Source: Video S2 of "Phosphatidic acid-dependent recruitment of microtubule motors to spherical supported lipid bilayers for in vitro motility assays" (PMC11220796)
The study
The authors coat latex beads with a lipid membrane of chosen composition (spherical supported lipid bilayers, SSLBs), incubate them with motor-enriched extracts (ATP releasate) from Dictyostelium or rat brain, and test in vitro how phosphatidic acid (PA) in the membrane affects motor activity on microtubules.

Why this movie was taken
It is an example free-run recording of one SSLB (500 nm latex bead; membrane most likely 95 mol % phosphatidylcholine (PC) + 5 mol % PA) with Dictyostelium releasate and ATP, to be compared with a PC-only bead. No cells are present. An optical trap places the bead on an in vitro polymerized microtubule stuck to the coverslip; the trap is switched off for free-run recordings. Single panel, label-free differential interference contrast (DIC), no fluorescent marker. Acquired at 30 frames per second; 300 frames would be about 10 s if none were dropped. No clock is printed. Scale bar 1 µm.

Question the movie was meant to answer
How does a bead with this membrane behave on a microtubule once the trap is off, in speed, continuity and direction?

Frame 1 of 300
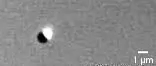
The system is a stripped-down version of intracellular cargo transport. A 500 nm latex bead, wrapped in a lipid bilayer (most likely PC with 5 mol % PA), stands in for an organelle. Dictyostelium extract supplies the motors, and a microtubule stuck to the coverslip is the track. In cells, dynein generally walks toward microtubule minus ends and most cargo kinesins toward plus ends. Each ATP cycle drives a step of roughly 8 nm, and several motors on one cargo can prolong a run. PA is a small, negatively charged lipid that could recruit motors or their adaptors directly, or change how they gather and work on the membrane. The experiment probes whether such a membrane carries enough active motors to move the bead, how steadily, and which way.

At the start, a single bead sits alone, its paired bright and dark halves coming from DIC contrast, which makes it look larger than 500 nm. The microtubule is not discernible, so neither its path nor its polarity can be read here. One frame also cannot tell whether the trap is still holding the bead or motors have engaged. Sustained movement along one line would point to motor-driven transport, whereas back-and-forth jitter would suggest tethered thermal motion.

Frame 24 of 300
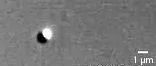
The optical trap is holding the bead while the coverslip is moved beneath it, so no motor-driven run has begun. A faint speck, probably fixed to the coverslip, shifts sideways by about 0.5 µm around frames 11–12 and begins to move again at frames 23–24. Through all this the bead keeps its place to within about 0.1 µm. A membrane anchored to a surface-bound microtubule would have been carried along with the surface, so the restraint is almost certainly the trap, not motors. This is probably the step in which the bead is positioned over a microtubule so that motors on its lipid membrane can reach the track.

The bright half of the bead becomes smaller as the field darkens toward the end of the interval. That need not mean trap release: the bead still holds its place while the surface moves. A change in the bead's height above the coverslip could also alter its DIC image. Microtubule contact, motor activity and direction remain unknown.

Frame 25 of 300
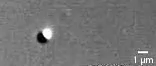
The trap still holds the bead while the surface slides beneath it. Over this single frame, about 33 ms, the speck on the coverslip shifts by roughly 0.2–0.3 µm, yet the bead stays in place within measurement error. A membrane firmly linked to the microtubule would have been dragged along by most of that distance, so no tight motor linkage is holding it now, although a brief or slack contact cannot be excluded.

The smaller bright half seen in the previous frame persists. If it marked trap release, the bead should have begun to wander by 0.1–0.2 µm along any one axis or follow the surface, and it does neither. The positioning step is therefore probably still under way, and nothing here reports stepping or direction.

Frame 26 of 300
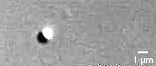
The bead is still held by the trap, with no sign that motors have begun carrying it. Its dark side and the boundary between its halves keep their position within a few hundredths of a micrometre over this roughly 33 ms step, and the coverslip speck has also paused, so this frame alone no longer separates trap from tether. The bright half looks larger only because the whole field has brightened, pushing more of the bead's halo to saturation.

This weakens my earlier link between the small bright half and the bead's height, since its size follows the overall image brightness. Switching the trap could conceivably alter the light reaching the camera, but the bead does not wander or follow the surface, so nothing here shows a release. Speed and direction remain unmeasured.

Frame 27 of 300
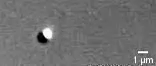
The bead remains held in place as the coverslip finishes its move, and no motor-driven run has started. The speck on the surface makes a last shift of about 0.1 µm, while the bead stays put to within a few hundredths of a micrometre over this roughly 33 ms step. The field darkens again and the bright half shrinks with it, which supports reading the bright frame as image flicker rather than trap release.

Since frame 24 the surface has travelled about 0.4 µm past the bead, and since the start about 1 µm. The bead followed none of it, so the trap is what holds it, and its membrane was not tightly linked to the microtubule during the move. From here, motors may reach the track if it now lies below the bead. Whether they bind, and which way they would pull, remains unknown.

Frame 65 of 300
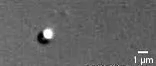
The bead stays restrained for most of this interval, now above a coverslip that has stopped moving, then shows a first hint of release at its end. For about 1.2 s its position varies by only a few hundredths of a micrometre. With the surface still, a trap and a motor linkage would look alike. The trap held the bead just before, so it probably still does, and motors may be engaging under it.

In the last 0.2–0.3 s the field dims and the bead's image changes differently from the earlier flicker: from about frame 62 the dark half gains a paler notch beside a rounder bright half. At frame 65 the bead shifts by about 0.07 µm. The coverslip speck keeps its position and sharpness, so a focus shift of the whole microscope is unlikely; the bead itself probably changed height, perhaps because the trap was released or motors drew it toward the microtubule. These cannot be separated, and one step does not yet establish transport or direction.

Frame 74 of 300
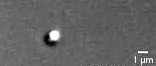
The bead has begun to travel, and motors on its membrane are probably now carrying it along the microtubule. It advances in the same direction at every step, covering about 0.7 µm in 0.3 s, or roughly 2 µm/s, with a slower first few frames and no visible pause or reversal. Free diffusion could produce a similar net distance, but with erratic jumps of 0.1–0.2 µm per frame, whereas this bead's sideways scatter stays within a few hundredths of a micrometre. That steadiness suggests a membrane held to a track and pulled by ATP-driven stepping.

The crescent-shaped dark half persists throughout, so the change at frame 65 now looks like the start of this run, probably at or soon after trap release. Slow flow or trap steering is not excluded.

Fast Dictyostelium dynein or kinesin-3 could reach this speed. Without visible microtubule polarity, neither can be chosen, and PA's contribution needs the PC-only comparison.

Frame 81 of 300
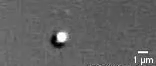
The bead is still running, and the motors on its membrane probably keep at least one grip on the microtubule throughout. It moves about 0.7 µm in 0.23 s, close to 3 µm/s, without a visible pause or reversal. It advances roughly 0.1 µm per frame along the same general heading, with only a slight sideways drift. Free diffusion would scatter the bead by about that much or more per frame, backward as often as forward, so it fits poorly, although flow or trap steering remains possible.

The earlier 2 µm/s estimate included a slow start, so this is probably nearer the cruising speed; dropped frames would make it an overestimate. With 8 nm steps, this is about 350–400 steps per second. Water drag on such a bead is well below 1 pN, small against the piconewton forces motors produce, so they should be stepping nearly unloaded. The speed suits a fast Dictyostelium motor, but plus- or minus-end direction remains unknown.

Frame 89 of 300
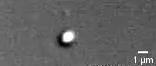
The bead keeps running in the same direction, but its motors no longer seem to carry it at an even pace. It covers about 0.65 µm in 0.27 s, or 2.5 µm/s on average: 3 µm/s or slightly more until frame 84, nearer 1 µm/s for the next two frames, then about 2 µm/s, with no reversal. My earlier 3 µm/s is therefore better read as a fast phase than as a steady cruising speed.

The slowdown begins with one abrupt event. Between frames 84 and 85 the bead hops about 0.14 µm sideways while hardly advancing, and in the same frame the pale notch in its dark half gives way to a larger bright half and softer dark rim. A speck on the coverslip keeps its position and sharpness, so neither stage movement nor refocusing explains it: the bead itself changed height or the way it sits on the track. One motor may have let go while another held on, letting the bead swing to a new position on its tether; a large thermal swing on a loose tether is the alternative. Motor identity and polarity remain unknown.

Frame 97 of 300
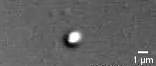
The bead is still being carried in the same direction, so its membrane probably remains linked to the microtubule by at least one active motor. It advances about 0.6 µm in 0.27 s, or 2.3 µm/s, close to the previous average, and its sideways scatter stays within about 0.05 µm. The sideways shift seen earlier has not recurred, and the bead's DIC image is largely unchanged. Whatever loosened or tilted the bead then did not end the run.

Progress eases to roughly 1.5 µm/s over frames 92–96, with almost no gain at frame 95, then jumps ahead in the last frame, with no reversal. Comb-like edges on the bead around these frames suggest mixed video fields, so these brief speed changes may not reflect motor stepping.

The run now totals about 2.6 µm in roughly 1 s. In other in vitro work, single dyneins or kinesins often detach after one to a few micrometres (medians about 3.3 µm for activated human dynein and 0.6 µm for a kinesin-3, PMC10662051), so several motors may be sharing this bead, though one highly processive motor could suffice. Steady flow is not excluded, and track polarity remains unknown.

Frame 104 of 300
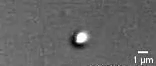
The motors are still carrying the bead the same way along its track, now back near the fast pace of the earlier phase. The bead advances about 0.7 µm in 0.23 s, close to 3 µm/s, gaining roughly 0.1 µm per frame without a visible pause or reversal. It drifts sideways by less than 0.1 µm and keeps the same crescent-shaped DIC image, so it probably stays at a similar height on its tether.

The return to this pace suggests that the slower stretches since frame 84 were temporary, rather than a lasting loss of motor activity.

Dictyostelium extract can supply both plus-end and minus-end motors. If both were bound and pulling, stalls or reversals would be expected from their tug-of-war. None is visible, so one polarity probably dominates, though this movie cannot show whether PA causes that. The run is now about 3.3 µm in roughly 1.3 s, further supporting shared or highly processive motors. Steady flow and track polarity remain unresolved.

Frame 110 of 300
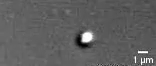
The motors are still carrying the bead in the same direction, though they seem to ease off from the fast phase. The bead advances about 0.5 µm in 0.2 s, or roughly 2.5–2.7 µm/s. Most of the gain comes early, at nearly 4 µm/s over the first two frames and closer to 2 µm/s over the last two, without a reversal. Sideways drift stays within about 0.05 µm and the DIC image hardly changes, so nothing suggests that the membrane has let go of the microtubule or changed its grip.

An error of a few hundredths of a micrometre per frame equals about 1 µm/s, and a bead swinging on flexible motors adds similar scatter. The slowing is therefore only tentative evidence of changed stepping.

The run now spans about 3.8 µm in 1.5 s. Its average of roughly 2.5 µm/s describes motor performance better than the brief peaks do. Track polarity and PA's contribution remain unknown.

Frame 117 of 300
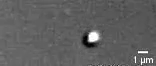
The motors are still carrying the bead in the same direction, and their grip on the microtubule looks unbroken. The bead advances about 0.65 µm in 0.23 s, or roughly 2.8 µm/s: about 3.5 µm/s over the first three frames, then nearer 2 µm/s, with no pause or reversal. The easing resembles earlier ones and is still close to measurement error, so it probably reflects load sharing among motors or swing on flexible tethers rather than failing activity.

The bead's sideways scatter, about 0.05 µm here, is informative. A free bead carried by flow should still wander several tenths of a micrometre sideways in this time. I therefore gave steady flow too much weight earlier: flow alone fits poorly, although a steered trap or a passive sliding tether could still confine the bead.

The run now spans about 4.6 µm in roughly 1.7 s, averaging about 2.6 µm/s, which favours several motors or a very processive one. Its polarity remains unknown.

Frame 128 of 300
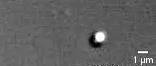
The motors are still carrying the bead in the same direction, but they have slowed for longer than before. The bead advances about 0.65 µm in 0.37 s, or 1.8 µm/s. It makes only about 1.5 µm/s until frame 124, with almost no gain in that last frame, then recovers to roughly 2.3 µm/s. At the previous pace it would have gained nearly twice as much by frame 124. This shortfall exceeds measurement error, so the slowing is probably real, although uneven frame timing could contribute.

As it slows, the bead drifts about 0.1 µm sideways by frame 120, and its bright half becomes rounder again with the pale notch returning in the dark half, much as before the hop at frame 85. The bead has probably settled back to its earlier height or seat on the track, without letting go of it.

Water drag is too small to slow motors this much. More plausible causes are an added resistance, such as an obstacle on the microtubule, brief contact with the coverslip, or a motor that is slower or pulls the opposite way. The run now spans about 5.2 µm in 2.1 s, averaging 2.5 µm/s and still without a visible reversal. Track polarity remains unknown.

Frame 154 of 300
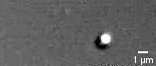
The bead's transport has nearly stopped, yet its membrane still seems anchored to the microtubule. It first advances about 0.3 µm by frame 132, near 2.4 µm/s, then adds only about 0.2 µm by frame 141. After that it gains less than 0.1 µm in roughly 0.4 s, where the earlier pace would have carried it about 1 µm. A free bead would typically wander nearly a micrometre along each axis in that time, so this is a stall on a tether rather than a detachment.

The slowdown around frame 124 may have been an early sign. The motors may have met an obstacle or the microtubule's end, the membrane may have stuck to the coverslip, or a bound motor may be inactive. Opposing motors could also be deadlocked, so my earlier inference that one polarity dominates holds only for the moving phase. In other work, motor-driven vesicles pause even when they carry motors of one polarity only, and inactive bound motors were proposed as part of the cause (PMC10662051). A re-engaged trap is not excluded. The run reached about 5.8 µm; renewed movement or a reversal would help separate these causes.

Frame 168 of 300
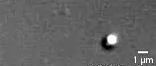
The motors have restarted transport in the original direction, so the stall was a pause rather than the end of the run. The bead first creeps about 0.1 µm by frame 159, then surges about 0.35 µm in 0.13 s (roughly 2.6 µm/s), matching its earlier pace, and eases to about 1 µm/s by the end. Overall it gains about 0.6 µm in 0.47 s, with no visible reversal and sideways scatter near 0.1 µm.

Recovery in the same direction largely rules out two of my explanations for the stall, the microtubule's end and permanent sticking to the coverslip. A temporary hindrance fits better: an obstacle, a brief surface contact, or an inactive or opposing motor that let go around frame 159 and freed the driving motors. A trap held on and then released is less likely but not excluded.

The renewed slowing suggests some resistance may remain. The run now spans about 6.4 µm in 3.4 s, averaging about 1.9 µm/s with the pause included; track polarity is still unknown.

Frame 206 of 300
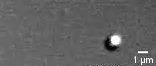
The bead has dropped into a second slow phase, in which its motors seem to creep against resistance before starting to speed up. It gains only about 0.2 µm from frame 168 to 200, near 0.2 µm/s, then about 0.15 µm by frame 206, or 0.8 µm/s. It moves in the original direction, with no visible reversal and less than 0.1 µm of sideways drift. A free bead would wander far more, so the membrane remains held tightly to the track.

Forward creep, though uneven, suggests that some motors are still stepping, though a tether slipping under thermal motion is possible. A second slowdown about 0.6 µm beyond the first weakens my single-obstacle explanation. A hindrance travelling with the bead fits better, such as an opposing or weakly active motor, or intermittent dragging on the coverslip. Falling ATP seems unlikely given the earlier surge.

The run now spans about 6.8 µm in 4.7 s, averaging 1.4 µm/s. Track polarity remains unknown.

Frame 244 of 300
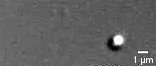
The motors are still only creeping, so the speed-up I noted at frame 206 was brief and did not begin another fast run. The bead gains about 0.1 µm by frame 212, nearly stalls until frame 225, then adds about 0.15 µm by frame 244. This totals about 0.27 µm in 1.3 s, or 0.2 µm/s, in the original direction with no visible reversal and almost no sideways drift.

At 8 nm per step, this net rate equals about 25–30 steps per second, a tenth or less of the fast phase. The consistently forward creep, now about 0.65 µm since frame 168, favours active stepping against resistance over a passively slipping tether, which should slip both ways. It also makes a stationary trap less likely. Opposing or inactive motors, or dragging on the coverslip, fit best; a handover to slower motors is also possible.

The run now spans about 7.1 µm in 6 s, averaging 1.2 µm/s. Track polarity remains unknown.

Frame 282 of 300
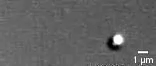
The motors have stopped making measurable progress, so the slow creep has given way to a full stall. From frame 244 to 282, roughly 1.3 s, the bead stays within about 0.05 µm, whereas the earlier creep would have carried it about 0.25 µm and the fast phase about 3 µm. The small offset at the end is within measurement error and is not a reversal.

A free bead would typically wander more than a micrometre, so the membrane is still anchored. This tightness, with an almost unchanged DIC image, suggests a short or multiple linkage rather than one loose tether. Deadlocked or inactive motors, or sticking to the coverslip, would all fit. I ruled out the microtubule's end and permanent sticking only for the first stall; both are possible again here, as is a re-engaged trap.

The run remains about 7.1 µm, now over 7.2 s, averaging 1.0 µm/s. That average blends fast transport with long stalls. Track polarity remains unknown.

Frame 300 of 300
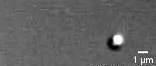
The bead remains stalled to the end of the movie, with its membrane still anchored and its motors making no measurable progress. It stays within about 0.05 µm over these last 0.6 s, and its DIC image does not change. The standstill has now lasted about 1.9 s since frame 244, roughly three times the first pause, and no restart is seen. Sticking to the coverslip, inactive or deadlocked motors, or the microtubule's end therefore remain possible, as does a re-engaged trap. In a related assay, dynein-driven phagosomes from Dictyostelium often ended their runs stuck at obstacles or at the end of the microtubule (PMC4752818). The long creep beforehand slightly favours growing resistance over an abrupt end of the track.

Overall, this bead travelled about 7.1 µm in one direction: about 2.5 µm/s for the first 2 s, then a pause, a brief surge, slow creep and this stall. Its membrane evidently supports fast, probably motor-driven transport, but not continuous transport. Whether PA causes that speed, or the interruptions, requires many beads and the PC-only comparison; plus- or minus-end direction requires a polarity-marked microtubule.

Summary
The bead mimics an organelle: motors from Dictyostelium extract bind its lipid membrane and probably turn ATP hydrolysis into steps along a fixed microtubule. At first the trap holds it: until about 0.9 s (frame 27) a speck on the coverslip moves about 1 µm beneath the bead, which does not follow. A surface-bound tether is therefore excluded for that time. From 0.9 to 2.1 s both are still. Then, as the field dims and the bead's image changes, it starts to move, probably at trap release. It runs one way at about 2.5 µm/s for 2 s, fluctuating between roughly 1.5 and 3 µm/s. One abrupt sideways hop of 0.14 µm (frames 84–85) probably marks a change in how it is tethered. It nearly stops at 4.7–5.3 s (frames 141–159), surges briefly at its earlier speed, then creeps unevenly at about 0.25 µm/s until 8.1 s (frame 244) and stalls to the end. In all it travels about 7.1 µm without visible reversal. Free diffusion would have scattered it much more, so the membrane probably stayed linked to the track even when stalled. Load sharing by several motors, or one very processive motor, could sustain such a run. Growing resistance, from opposing or inactive motors or coverslip contact, would explain the later slowing.

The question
The movie answers this partly. Speed is the clearest part: about 2.5 µm/s during the main run (frames 65–128), but 1.0 µm/s averaged from frame 65 to 282. These values assume 30 frames per second with none dropped. The fast speed suits Dictyostelium motors of either direction: its kinesin-3 moves organelles at about 2.6 µm/s (PMC7140473), and dynein-driven phagosomes move at about 2.1 µm/s (PMC4752818). Continuity is mixed: the run is unbroken for about 2 s, then interrupted by a pause (141–159), a brief surge (159–163), creep (168–244) and a stall (244–300). Direction is consistent in space, but minus- or plus-end direction cannot be read because the microtubule's polarity is not marked. The companion recording, probably the PC-only bead, also covers about 7.6 µm, with runs at 1.6–1.9 µm/s and standstills of a second or more. Interrupted transport is therefore not peculiar to this bead, and one bead of each, of uncertain identity, cannot show what PA contributes.

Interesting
1. Recovery at full speed. After the first pause the bead surged at about 2.6 µm/s, so the driving motors were probably hindered rather than damaged or short of ATP. I am moderately sure of the recovery, less of its cause. Testing: mark obstacles and the coverslip height, and compare where different beads pause on the same microtubule.

2. Slow forward creep. Moving at a tenth of the fast speed could mean drag from opposing or inactive motors, or a handover to a slower motor. The creep is clear; its mechanism is a guess. Testing: deplete or inhibit dynein or individual kinesins, vary ATP, and measure force with the trap.

3. A long run without visible reversal. Although the extract may contain motors of both polarities, one may dominate, perhaps because motors slide and gather in the fluid membrane, as dynein does in microdomains on phagosomes (PMC4752818). I am fairly sure there was no reversal beyond about 0.05–0.1 µm, but unsure about clustering. Testing: use polarity-marked microtubules, labelled motors, and gel-phase versus fluid membranes with and without PA.

